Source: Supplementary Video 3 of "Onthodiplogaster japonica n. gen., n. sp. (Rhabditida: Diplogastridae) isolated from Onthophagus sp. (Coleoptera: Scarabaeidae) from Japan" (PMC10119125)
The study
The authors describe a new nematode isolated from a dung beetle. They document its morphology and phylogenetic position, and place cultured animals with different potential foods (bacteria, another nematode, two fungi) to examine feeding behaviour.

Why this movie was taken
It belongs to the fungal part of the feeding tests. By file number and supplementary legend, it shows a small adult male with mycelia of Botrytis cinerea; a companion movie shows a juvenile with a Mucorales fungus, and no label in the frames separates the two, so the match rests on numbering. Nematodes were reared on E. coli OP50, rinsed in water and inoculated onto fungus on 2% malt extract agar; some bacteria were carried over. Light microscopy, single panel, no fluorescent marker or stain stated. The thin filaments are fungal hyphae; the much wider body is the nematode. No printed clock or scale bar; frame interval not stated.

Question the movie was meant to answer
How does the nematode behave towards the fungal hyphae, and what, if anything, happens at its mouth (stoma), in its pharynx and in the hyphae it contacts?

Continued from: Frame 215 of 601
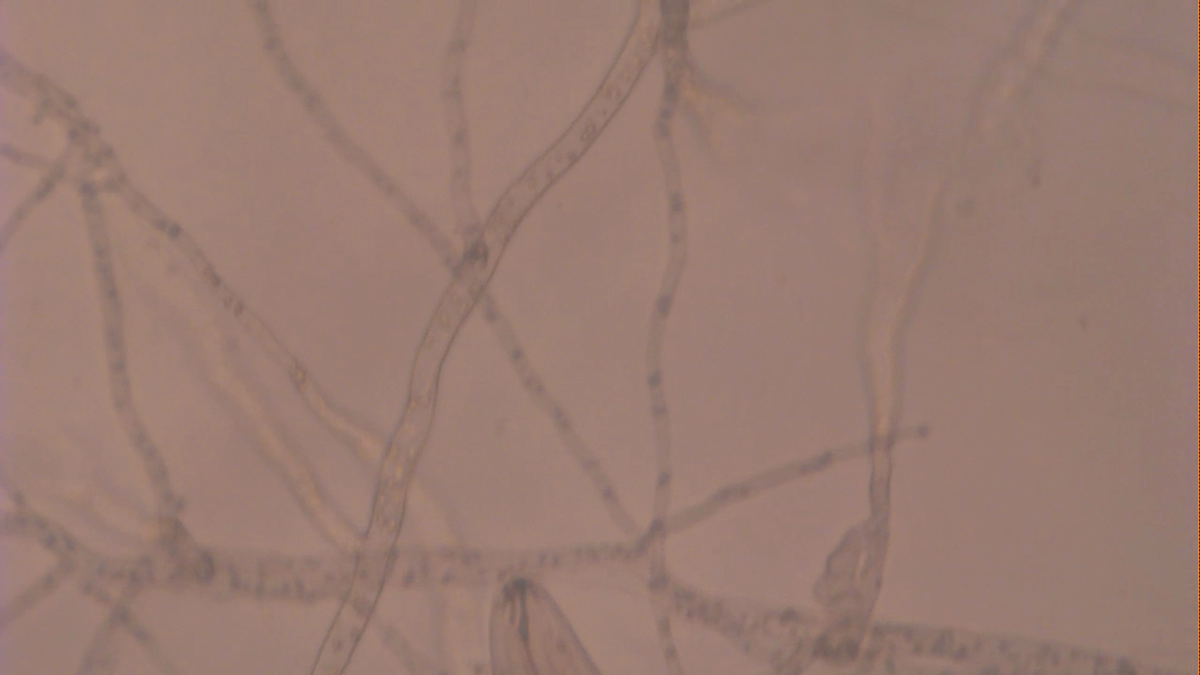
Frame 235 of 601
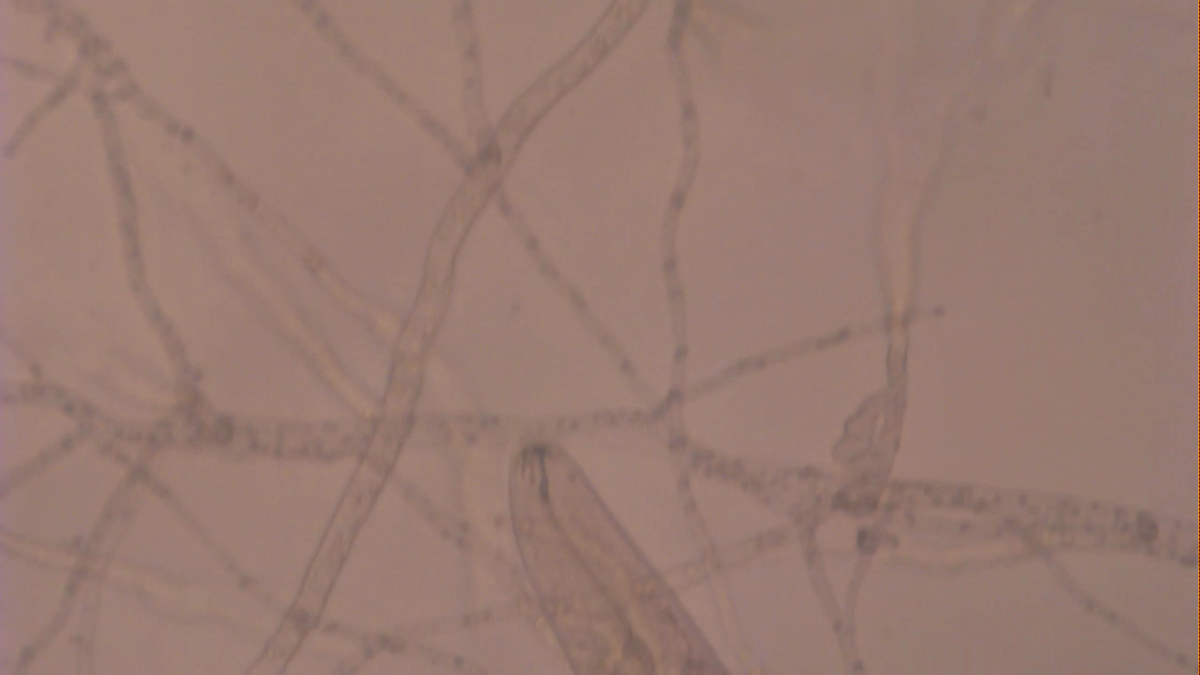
The male is still at the same feeding site, and the second compartment has probably lost more of its contents. He was out of view for part of this interval while the observer scanned the neighbouring mycelium, but on return his mouth lies at the same distance from the hyphal junction and his neck keeps its line. He could have left and come back unseen, though that seems unlikely.

Between his mouth and the crossing hypha, the lower, broader part of the tube is now pale, with only a few granules, in different places from before. Granules beyond the crossing stay dense. Continued outflow toward his mouth fits this, as it follows movement already seen in this compartment. The focal plane has deepened, however, so the exact amount lost is uncertain.

His stoma lining shows as dark rods, the one on one side heavier and reaching farther back; sharper focus could explain this. The hyphae the observer scanned away from him keep their walls and granules, consistent with damage confined to where he feeds.

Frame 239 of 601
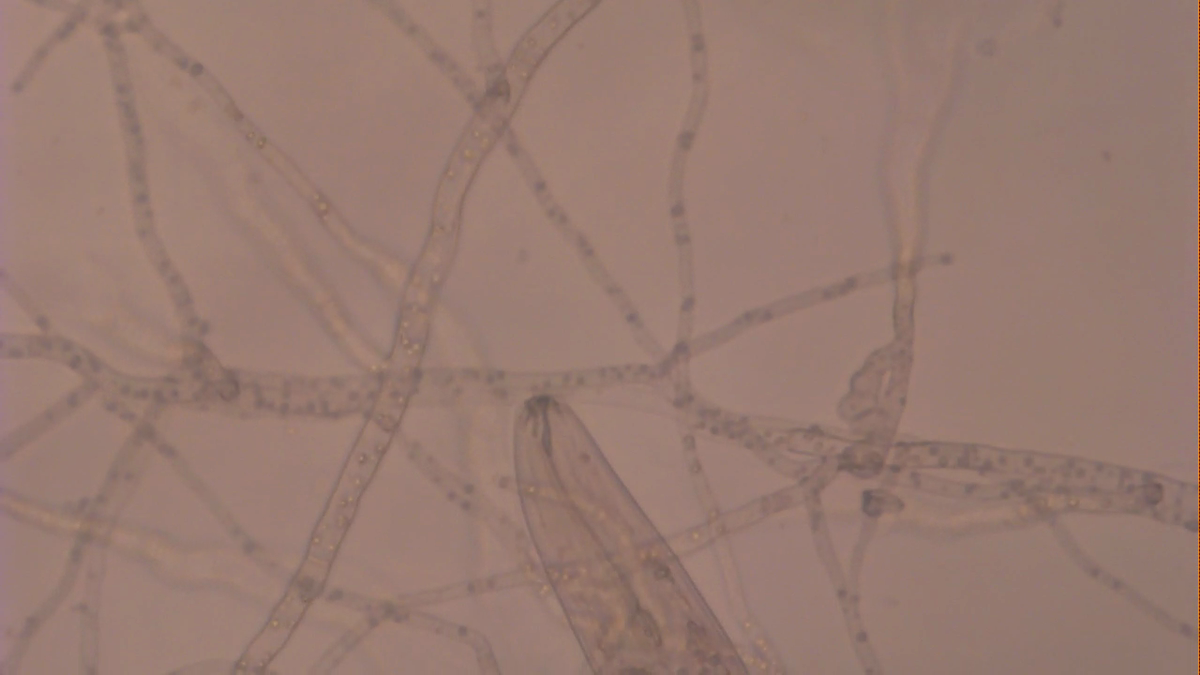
The male is still holding at the same site, and contents are flowing to him. In the pale stretch between the crossing hypha and his lips, a large granule runs toward his mouth by more than a quarter of his head's width within a few frames, while a small one creeps the same way. The upper strand has sharpened and keeps every granule in place, so this is movement inside the broader tube, not a focus effect. The pale stretch is therefore cytoplasm that has been drained, with the last granules being carried along. Beyond the crossing, granules still fill the full width and form a reserve.

Uneven speeds are expected in a tube where fluid runs fastest along the middle and drags at the wall. Turgor and suction could both drive it, and I cannot separate them here.

As his lips press forward, the dark spot inside his head moves back again, the push phase of the cycle seen earlier. The heavier stoma rod persists: perhaps a tooth or an unevenly thickened stoma wall. Many bright granules over his neck line up with hyphae crossing his body, so they are not evidence of swallowed food.

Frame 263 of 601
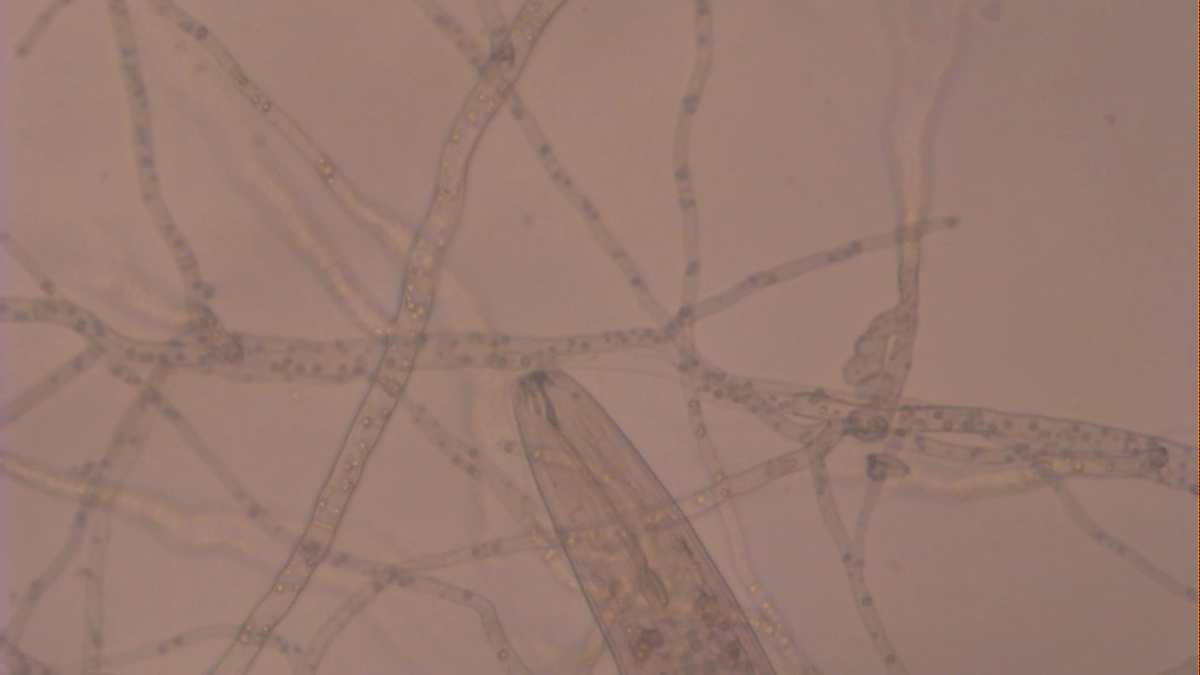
Fresh cytoplasm now streams into the drained stretch from farther along the hypha and runs toward the male's mouth. A group of granules arrives from beyond the crossing hypha, passes under it and moves steadily to his lips, fast at first and then slowing almost to a stop. A large granule lodges beside his mouth and others pack behind it. The refilling is therefore not a return of what was lost: the reserve beyond the crossing thins and shifts the same way. The upper strand is just as sharp and stays still. An open path past the crossing, with pressure higher there than at the wound, would produce this flow. It slows as the granules jam, perhaps because they block the opening.

His lips push at the wall, ease back, push again, and finally draw back slightly, with the dark spot in his head sliding back and forth in step. Some flow continues while the lips are eased, so turgor probably carries part of it.

The line behind his stoma can now be followed back to a loop-like outline, probably the lumen of the median bulb, the anterior pharyngeal pump in diplogastrids. It looks broad during the second push and narrower afterwards, so it may be pumping. The first segment stays empty.

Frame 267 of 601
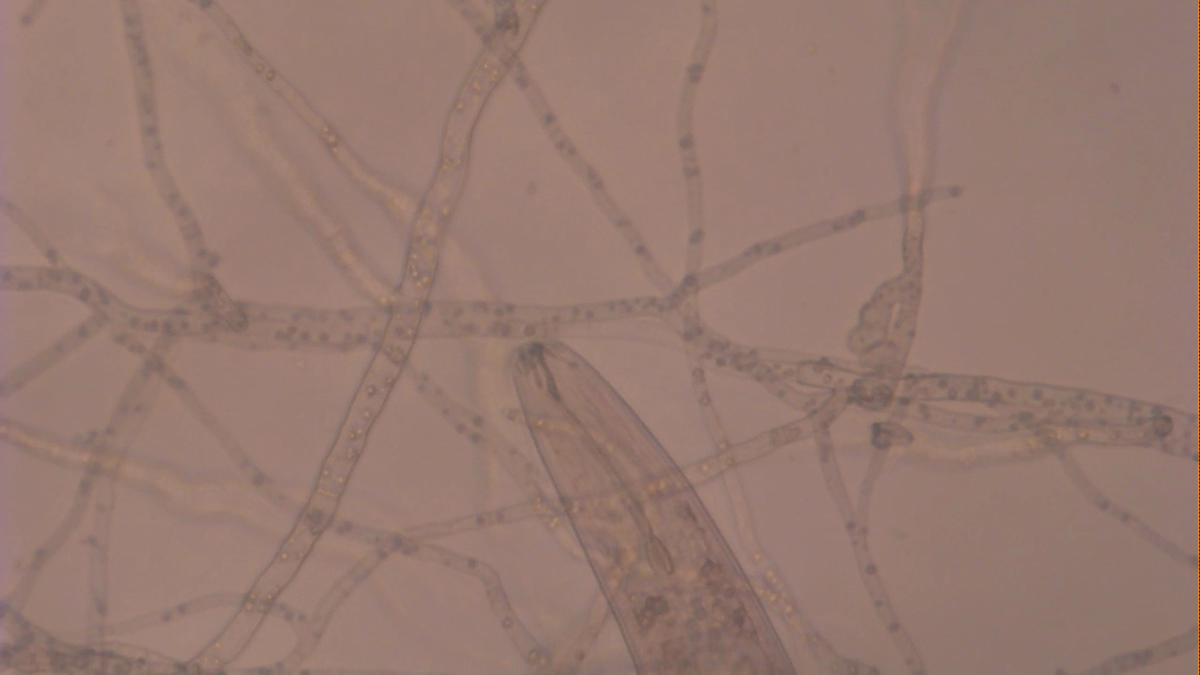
The male has eased his lips back a little from the wall, and the flow stands still. The large granule stays lodged beside his mouth with others packed behind it, all keeping their places. This suits an opening that is partly blocked, or a pause between strokes, in a compartment that is already breached. Measured against the junction, his tip shifts only slightly toward the filled side while the pharynx farther back stays put, so he is tilting his head rather than crawling.

The dark spot inside his head lies forward, close to the lips, as in earlier release phases. The heavier stoma rod looks thicker, and the probable median bulb lumen is a narrow, clear loop. In diplogastrids, radial muscle pulls this lumen open to create suction, so a narrow lumen with the lips eased is what the resting part of a pump cycle would look like. Two frames this close cannot show a stroke. The first segment stays empty.

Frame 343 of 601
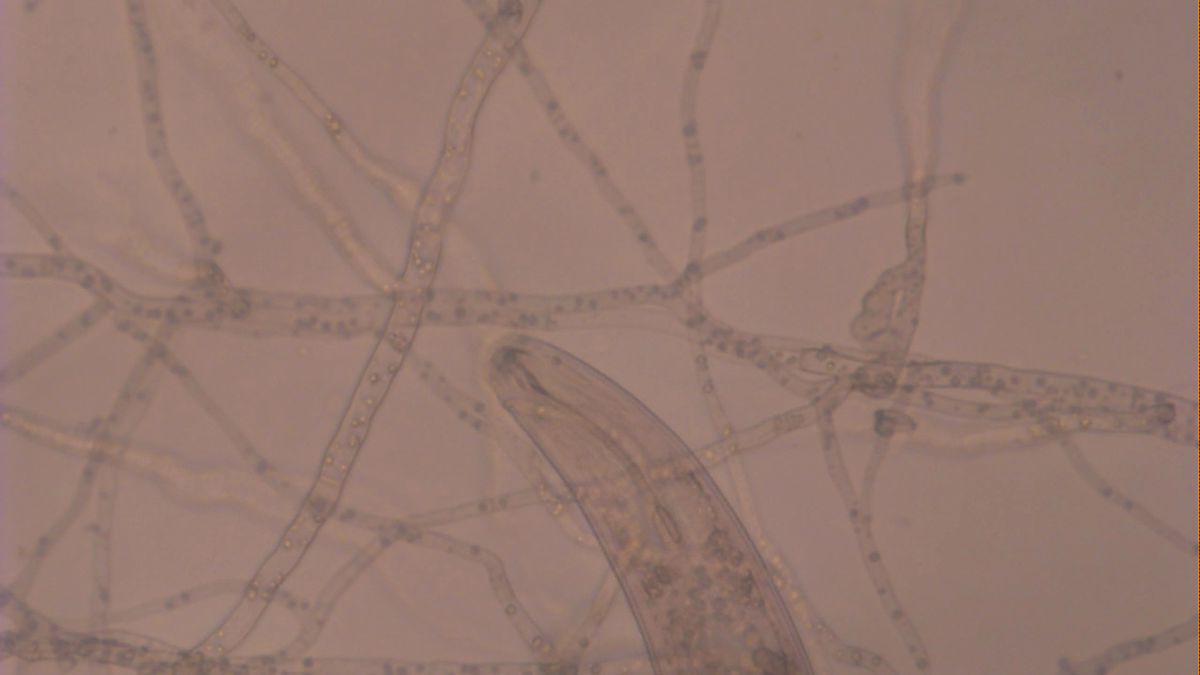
The male gives one more effective push, then ends his long hold and searches with his head. As his lips press forward and the probable median bulb lumen is wide, the granule lodged beside his mouth vanishes and the cluster behind it jumps into its place. Uptake of that granule is the likely reading, though I cannot see it inside him. More granules then pass under the crossing hypha and drift toward the near end of the compartment, quickly at first and nearly stopped by the end. The last part of this drift happens with his mouth off the filled part, so remaining pressure, not suction, must carry it.

After easing back and pressing again, his head swings toward the junction, along the drained segment, and then the other way. His neck finally arches strongly and his mouth leaves the wall. The pharynx behind barely shifts, so body-wall muscle is bending the neck.

The bulb lumen widens and narrows several times, including with his mouth away from the filled compartment, while nearby hyphae stay about equally sharp. I favour real opening by radial muscle. With his head clear, the cross-wall still marks the near end of the compartment, and a good number of granules are crowded behind it.

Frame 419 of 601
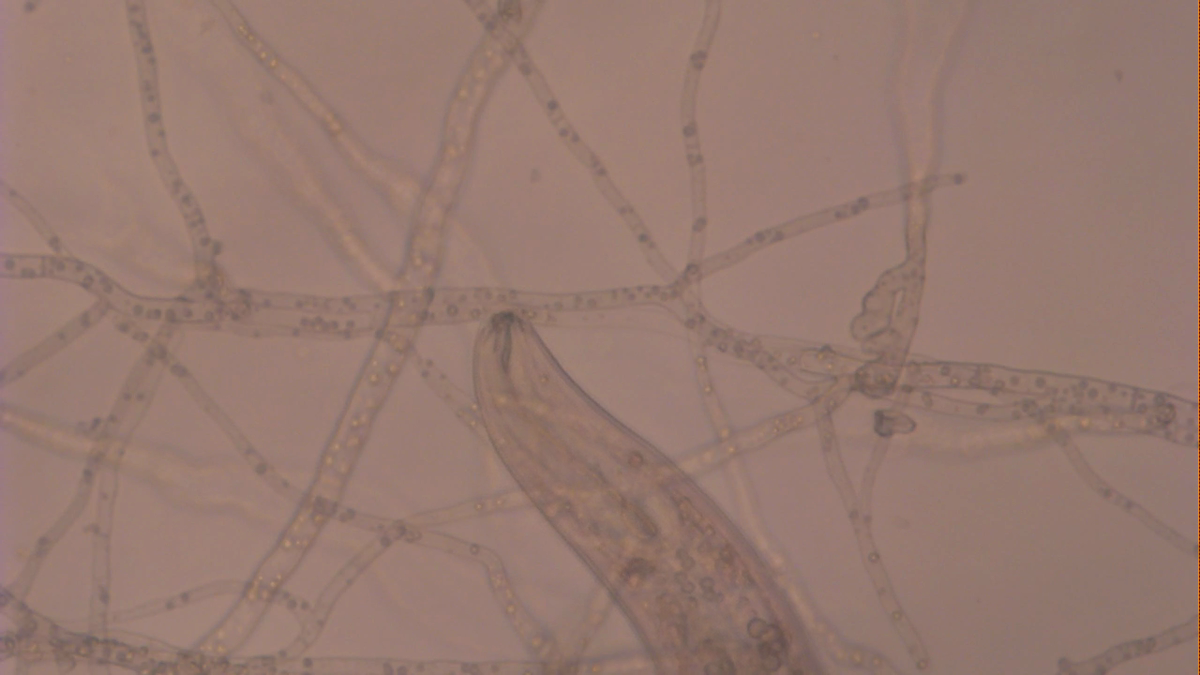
The male makes one more searching bend, then brings his lips back to the hypha, but at a new place. His neck arches further away from the junction with his mouth clear of the wall, then swings back, and his lips settle about half a head's width farther along than in the last hold. They are now beyond the cross-wall, on the side of the filled compartment itself. The pharynx behind shifts much less than the head, so body-wall muscle is mainly steering. Stepping on to the part that still holds cytoplasm suits a local search, probably guided by touch or leaked contents.

While his mouth is away, the granules in the compartment hardly move. Once he presses, those between his lips and the cross-wall look squeezed and broken up, yet the compartment does not empty in this interval.

The probable median bulb lumen opens moderately during the bend and narrows as he returns. It then opens to its widest oval while his lips press at the wall, closes as they ease back, and is about to reopen with the next push. Pump opening is thus coupled to pressing here. In Pristionchus, pharyngeal pumping and tooth movement run one to one during predation (PMC5677172); a similar coupling is possible, though I cannot resolve a tooth.

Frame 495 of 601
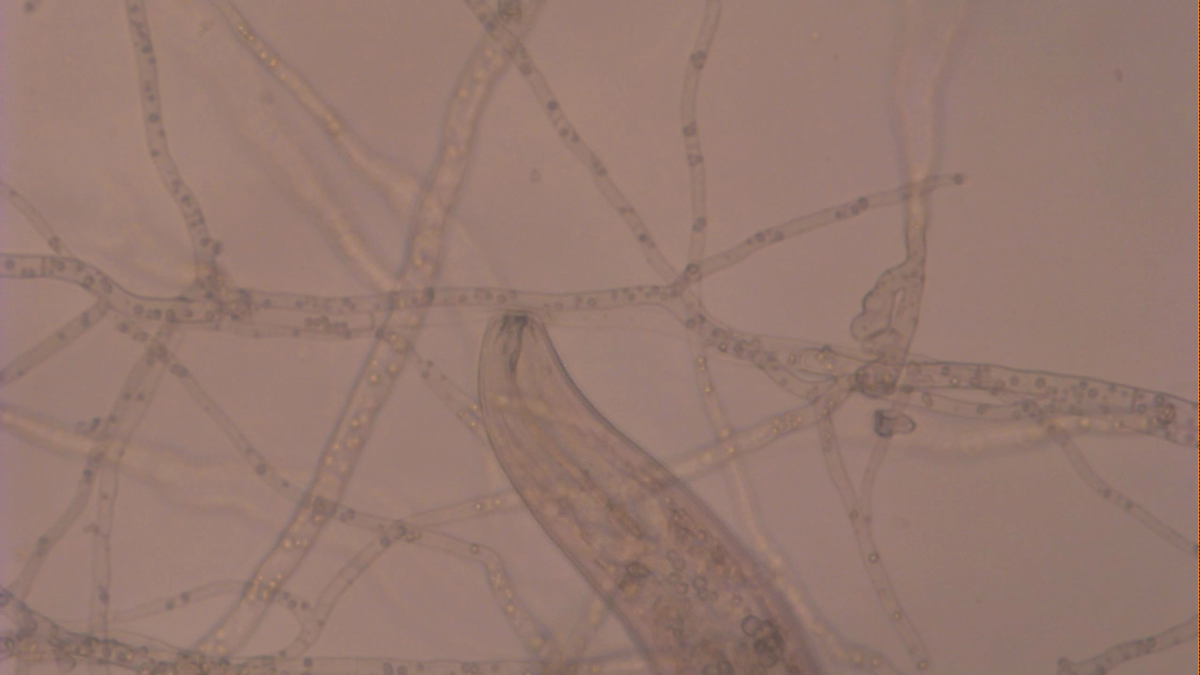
The male now empties the second compartment as far as the crossing hypha. Just as this hold continues into a new push, most granules between the cross-wall and the crossing vanish or rush to his lips in one step. The rest follow more slowly; one sits at the edge of his mouth for a while and then disappears. The stretch is clear well before the interval is half over and does not refill. The upper strand, equally sharp, keeps its granules in place. Sudden release suits a fresh puncture at this new site, with turgor doing much of the work and suction adding to it.

His pharynx pumps visibly during this hold. The probable median bulb lumen opens when his lips push forward and the dark spot in his head slides back, and narrows when both reverse, about every 6–10 frames. Such repeated, coupled changes are hard to explain by roll or focus, although focus does drift. No granule can be followed inside him.

Near the crossing, a curved cross-wall becomes clear, with granules held behind it. Cytoplasm passed this way earlier, so its pore has probably closed, as in wounded ascomycete hyphae, where the septum also bends toward the injured cell (PMC5745230). Late on, his tip tilts away from the junction, then back toward it.

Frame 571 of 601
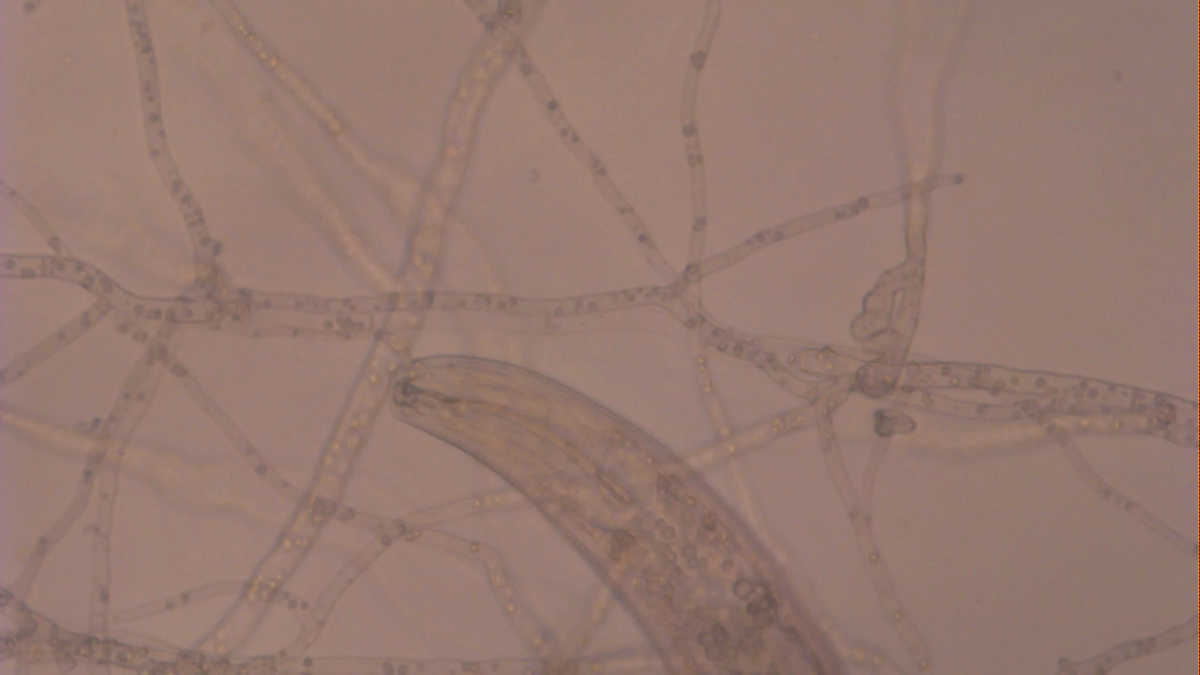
The male stops feeding at the drained stretch and searches with his head. His lips stay at the wall briefly, then his neck arches away from the junction, swings back for a short touch at nearly the same place, and arches away again, further than before. The pharynx and trunk shift much less than the head, so body-wall muscle is mainly steering his neck. The quick return and departure would suit re-testing a source that is now spent. His mouth ends beside the broad crossing hypha, which lies at another depth and keeps its granules, so contact is unproven.

With his head clear, the emptied hypha remains as faint walls and does not refill. It ends near the crossing at a curved cross-wall, bowed toward the drained side, which is what higher pressure behind a sealed septum would produce. Behind it, a granule cluster jumps abruptly closer to the wall while his head is away from the hypha, but it does not cross. The neighbouring compartment is therefore probably settling, not leaking. The thin strand above keeps its granules.

The probable median bulb lumen widens and narrows both at and away from the wall, so pumping continues without food at his mouth.

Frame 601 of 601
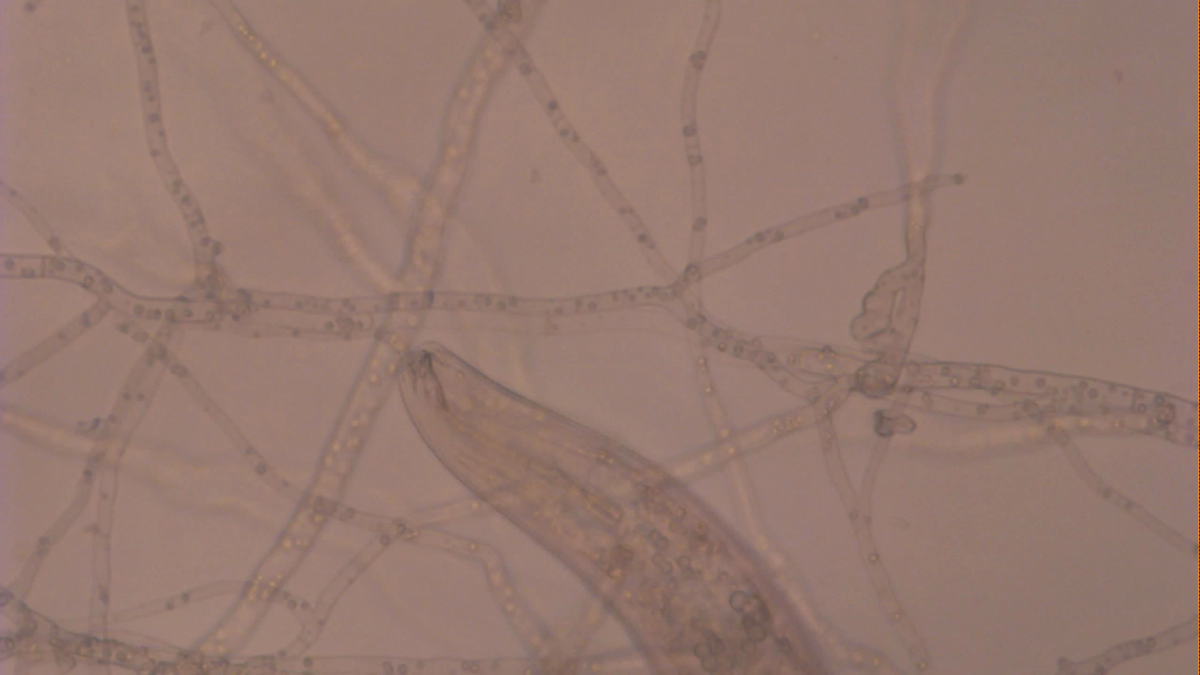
The male ends the movie still searching, while his pharynx goes on opening and closing with his mouth away from food. His neck first arches further from the junction, pauses, then straightens and swings steadily back, leaving his lips just short of the drained hypha beside the crossing. The trunk shifts little, so this is again mainly head steering.

While the head is nearly still at its furthest bend, the probable median bulb lumen closes from an oval to a thin dark line and soon reopens. Bending therefore explains little of it, and nearby hyphae stay similarly sharp, so relaxation and renewed contraction of radial muscle are likely, though a slight roll is possible. No food visibly enters. The dark stoma strands fan out on the return, but his head angle changes too.

His mouth overlaps the broad crossing hypha in projection, yet that hypha keeps its granules. The drained stretch stays empty up to the curved cross-wall, and the granules behind that wall stay put. Overall, he punctured and drained two neighbouring compartments of one hypha, and their contents moved to his mouth. A separate tooth stroke, the hole itself and granules inside the pharynx were never resolved.

